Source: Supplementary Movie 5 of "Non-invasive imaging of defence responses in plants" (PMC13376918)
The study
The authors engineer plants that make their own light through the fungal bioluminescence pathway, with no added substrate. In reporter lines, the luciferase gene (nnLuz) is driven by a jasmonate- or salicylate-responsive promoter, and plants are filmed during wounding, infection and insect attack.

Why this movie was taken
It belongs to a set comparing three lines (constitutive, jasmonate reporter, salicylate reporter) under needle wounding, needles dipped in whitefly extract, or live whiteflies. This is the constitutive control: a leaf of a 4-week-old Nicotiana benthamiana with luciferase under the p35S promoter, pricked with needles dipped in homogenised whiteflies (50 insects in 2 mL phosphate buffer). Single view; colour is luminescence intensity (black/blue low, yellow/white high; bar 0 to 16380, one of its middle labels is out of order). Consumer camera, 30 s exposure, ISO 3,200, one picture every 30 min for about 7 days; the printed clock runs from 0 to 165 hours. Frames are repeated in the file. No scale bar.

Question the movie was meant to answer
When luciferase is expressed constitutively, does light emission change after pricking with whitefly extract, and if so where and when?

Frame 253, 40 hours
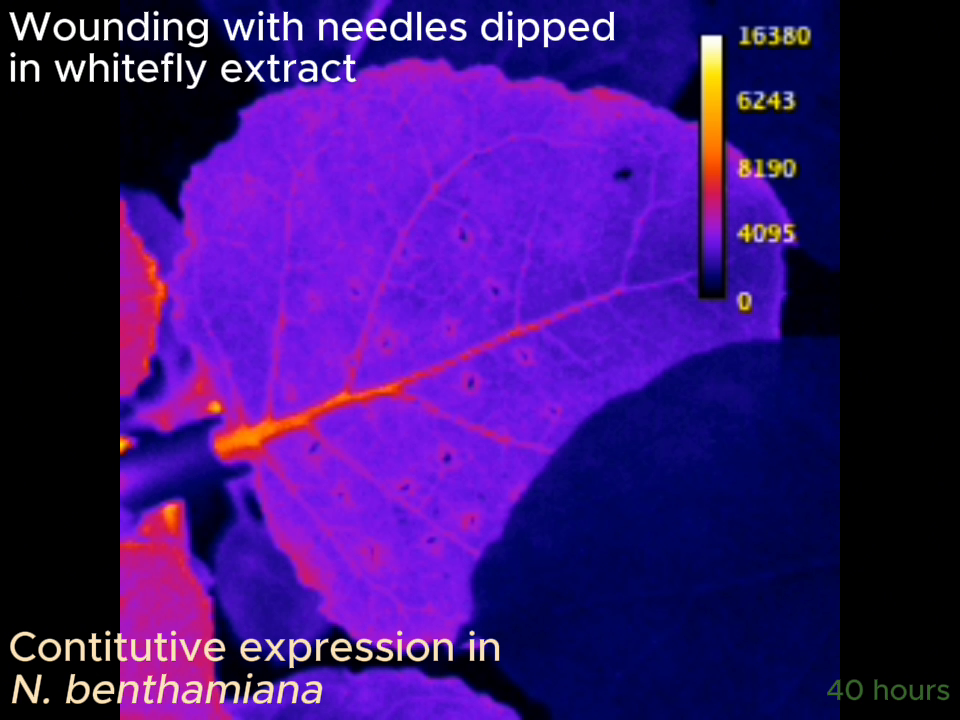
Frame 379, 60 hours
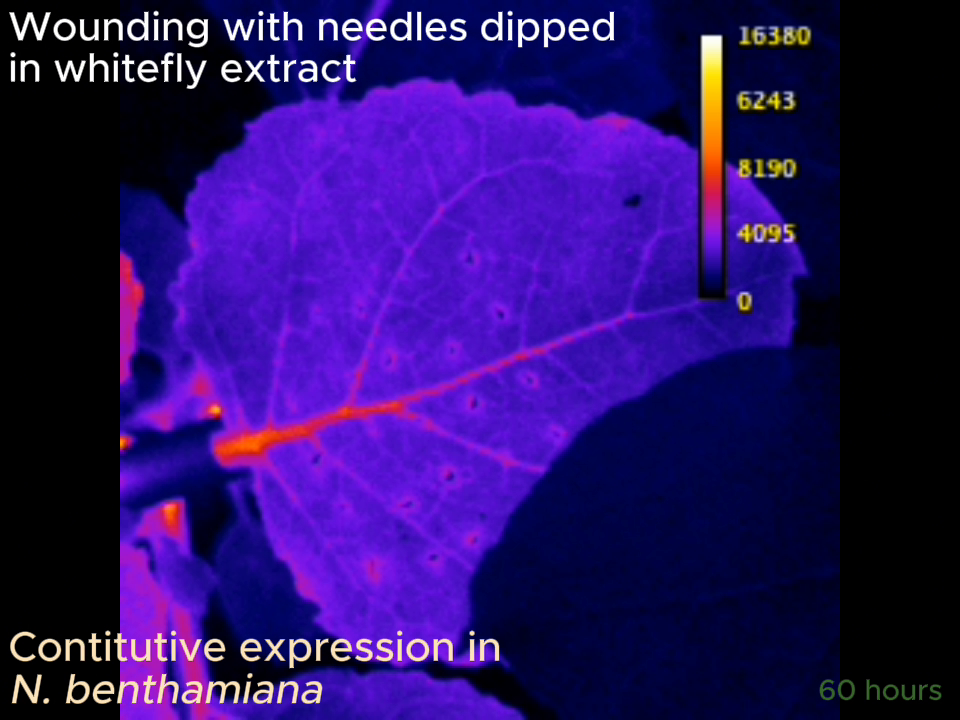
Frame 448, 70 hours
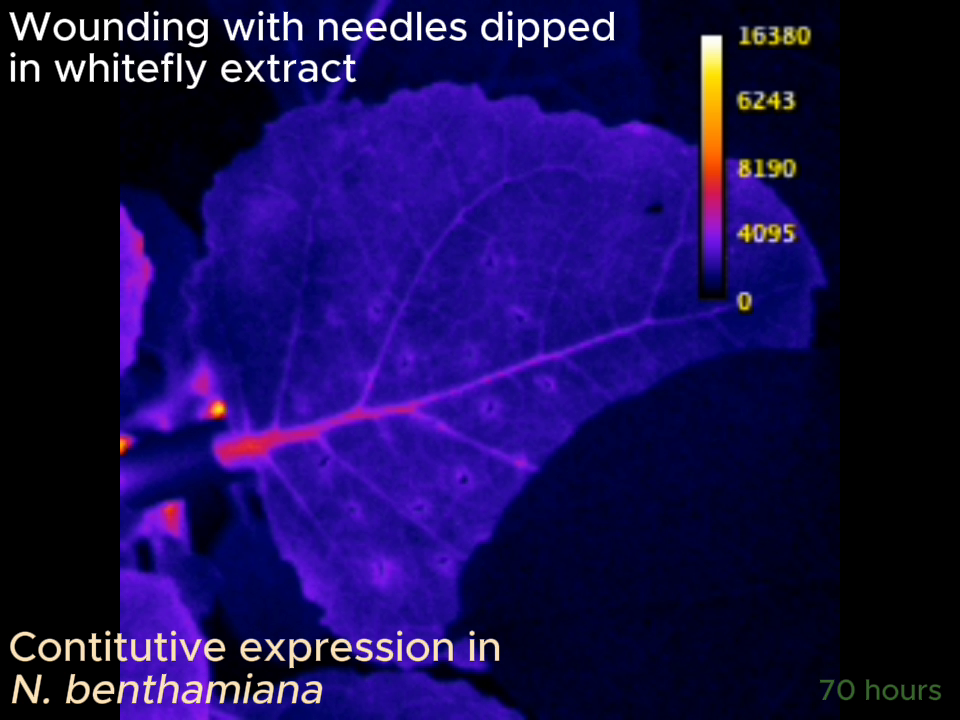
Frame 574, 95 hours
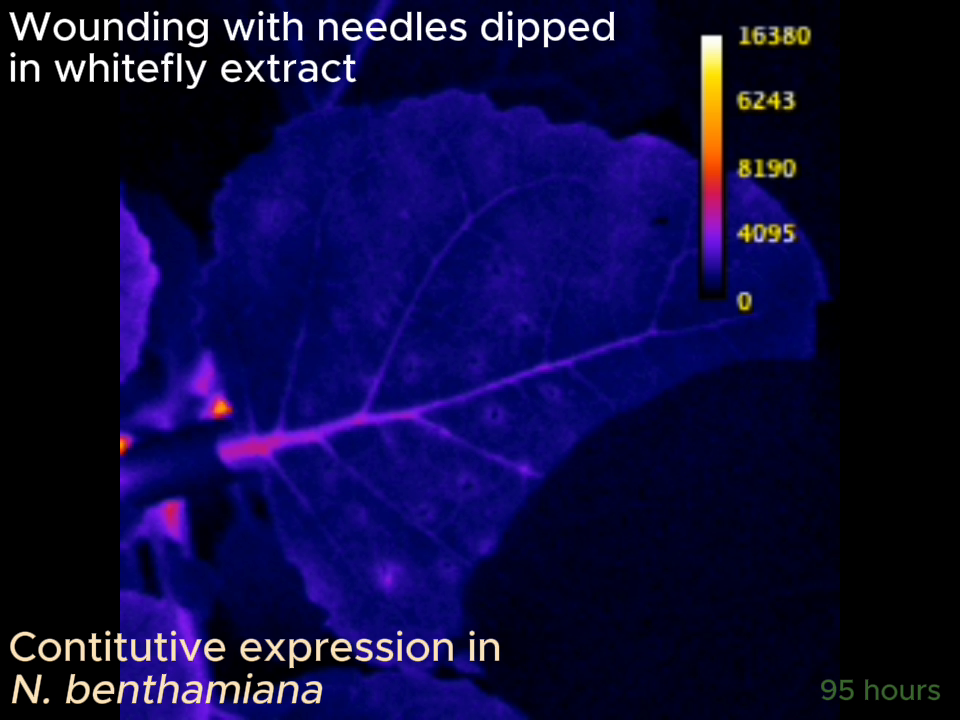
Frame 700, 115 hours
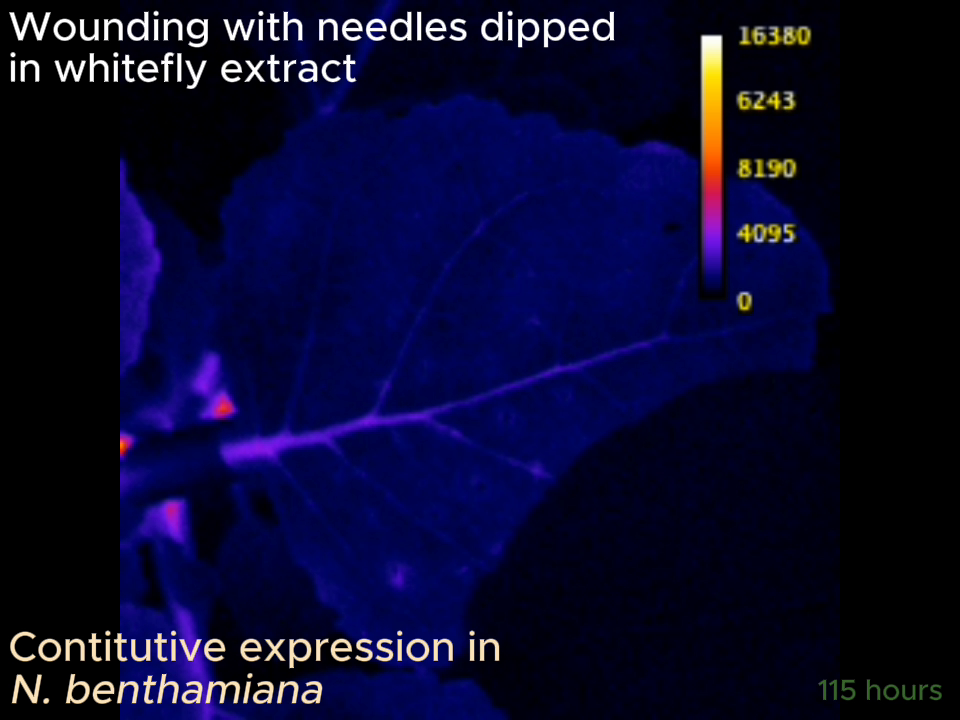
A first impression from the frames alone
The leaf loses its light in phase-gated steps, not by smooth decay. Seen: the blade holds nearly level for much of each day, then drops over several hours. The notes date falls from about 42, 66, 89, 112 and 136 hours, and the sheets show the same steps (frames 403 to 431, 546 to 574, 833 to 891). Inference: the process that removes light (sugar or precursor exhaustion, luciferase loss, reductant supply) may act mainly in one phase of the day and be poorly reversed in the next, giving a ratchet. This is more specific than a rhythm added to a steady decline. A clock could gate it, but a room temperature or light cycle acting on the enzyme or the camera would look similar.

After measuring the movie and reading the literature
Glowing leaf dims in daily steps
Constantly glowing tobacco leaves in three movies lost light mostly in the same half of each day, but steady dimming with an ordinary daily rhythm on top fits about as well as a one-way ratchet, and the cause was not tested.

First, what could not be tested: no Movie 5 image set here gives room temperature, light regime or a lamp standard, and no chemistry is available. The cause of the steps is therefore untested.

What is seen is firm. A leaf making luciferase all the time should fade smoothly if it is simply running down. This one loses more light in hours 16-28 of each daily block than in the following 12 h on 6 of 6 days in each of three blade regions, and so does the Movie 6 leaf. The Movie 4 leaf follows the same phase to about 110 h. That is 3 of 3 constitutive seven-day movies, one assayed leaf each; whitefly extract is not needed. In 12-h windows the Movie 5 blade changed by -0.07 to -0.55 in ln units. The fifth step is weak, only 16 of 24 region-days are near level between falls, and up to 55% of the first drop and 89% of the small fifth drop is recovered. 'Steps' is a fair description; 'never recovers' is not.

The interpretation, that the loss itself is gated, is not established. A trend multiplied by a sine makes plateaus because the rhythm's upward slope (0.020 per h) nearly cancels the trend (0.013-0.018 per h). Over 8 regions the sine is clearly better in 2, the ratchet in 1, and 5 tie. Both fail on unequal step sizes: the fourth fall is larger and the fifth much smaller than the sine predicts. By the finding's own refutation test, an equally good smooth fit counts against the stronger claim.

A physical confound is possible. Camera hot pixels cycle daily in Movie 8 in two independent halves, but not in Movie 11: 1 of 2 movies tested. The first pass, with fewer pixels, gave small amplitudes in both. Movie 5's scale hides such pixels, so this warns against assuming constant temperature and proves nothing about this leaf.

The nearest paper, PMC10363767, already reports dark dimming with falling precursors and diurnal light. PMC12235419 reports rhythmic light from a constitutive promoter, whereas 35S:Luz petals in PMC7164954 lacked the evening rise. What remains new is the combined trace. The source paper's Supplementary Fig. 12 shows this leaf at three times only; Supplementary Figs 13, 14 and 19-21 were not viewed.

My reading: decay times rhythm, about 60%, origin of the rhythm open. Comparisons of brightness between time points in these constitutive movies should allow for hour of day.

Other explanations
1. True phase-gated ratchet, about 12%. For: little recovery on days 3-4; Movie 4 blade prefers it by 17 AIC units (1 of 8 regions clearly). Against: partial recoveries on days 1, 2 and 5; 2 of 8 regions clearly prefer the sine.
2. A daily temperature cycle of room or camera as the sole driver of the rhythm, about 20%. For: in Movie 8, 37 persistent hot pixels carry a ~24 h cycle of 5.7% amplitude (periodogram maximum 24.5 h; independent halves 0.059 and 0.060, peaking at 23.6 and 0.5 h), while the constitutive blades of Movies 4-6 peak at 15-17 h on their own clocks. Against: it appears in 1 of 2 movies tested. In Movie 11, 38 pixels give 0.015 with halves out of phase, although that field's light peaks at 14.9 h. It cannot be tested in Movie 5 (scale 16 times coarser), and a common day and room for these movies is unproven. Hot pixels show temperature only indirectly.
3. Camera gain or display rescaling, under 5%. Against: same fixed colour bar; a dark corner stays about 250-290 to 90 h, apart from a brief dip near 75 h, while the blade falls from about 3500 to 1900; a small bud brightens as the blade dims (by eye). After 90 h the corner also falls, so this check weakens there.
4. Response to whitefly extract, under 3%. Against: same phase after plain needles and live whiteflies, and in unpricked neighbouring leaves.
5. Movement or shading, under 5% for the blade: three regions agree. The left-edge leaf's 52-63 h dips are such an artefact.

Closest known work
Nearest: PMC10363767 (opened, passages read). Same: autoluminescent plants dim gradually over 3 days of continuous dark with less caffeic acid and hispidin, and show diurnal light under 12 h/12 h. Left as new: only a half-hourly week-long trace in which the two combine into steps, in three leaves.
PMC12235419 (opened): 35S luciferase is rhythmic in duckweed in constant light, best matched by rhythmic luminescence efficiency. Supports a multiplicative rhythm; different luciferase, species and lighting.
PMC10923510 (opened): expects circadian influence on the pathway; no matching trace in the passages read.
PMC7164954 (opened), a result AGAINST a universal rhythm: 35S:Luz petals did not show the evening rise of pODO1:Luz, and its authors argue caffeic acid supply does not explain it. Detached petals, one day.
PMC10927554 (opened): word hits concerned culture and growth conditions only.
PMC5559614, PMC3869173, PMC9348821 (openings in search only): clock-timed starch use, a lead for gated depletion, not a test.

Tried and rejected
Colour-bar mislabelling as the cause of steps (one fixed bar, inverted throughout). Values under about 300 counts are quantised by the lookup table, so the lower-right leaf's 139-141 h drop is not trusted. Movie 4 after 110 h and the Movie 5 left-edge leaf were left out because tissue moves through the regions. The first hot-pixel search found title text and was discarded; a second gave amplitudes of 0.049 (Movie 8) and 0.030 (Movie 11) with fewer pixels; the stricter, persistent set kept the cycle only in Movie 8. The Movie 6 old leaf's fitted period of 27.5 h departs from 24 h and is reported as a misfit, probably from overlap with the moving main leaf. A fifth-order trend improves rms (0.084 to 0.063, upper blade) but can absorb daily structure and was not used to choose a model.

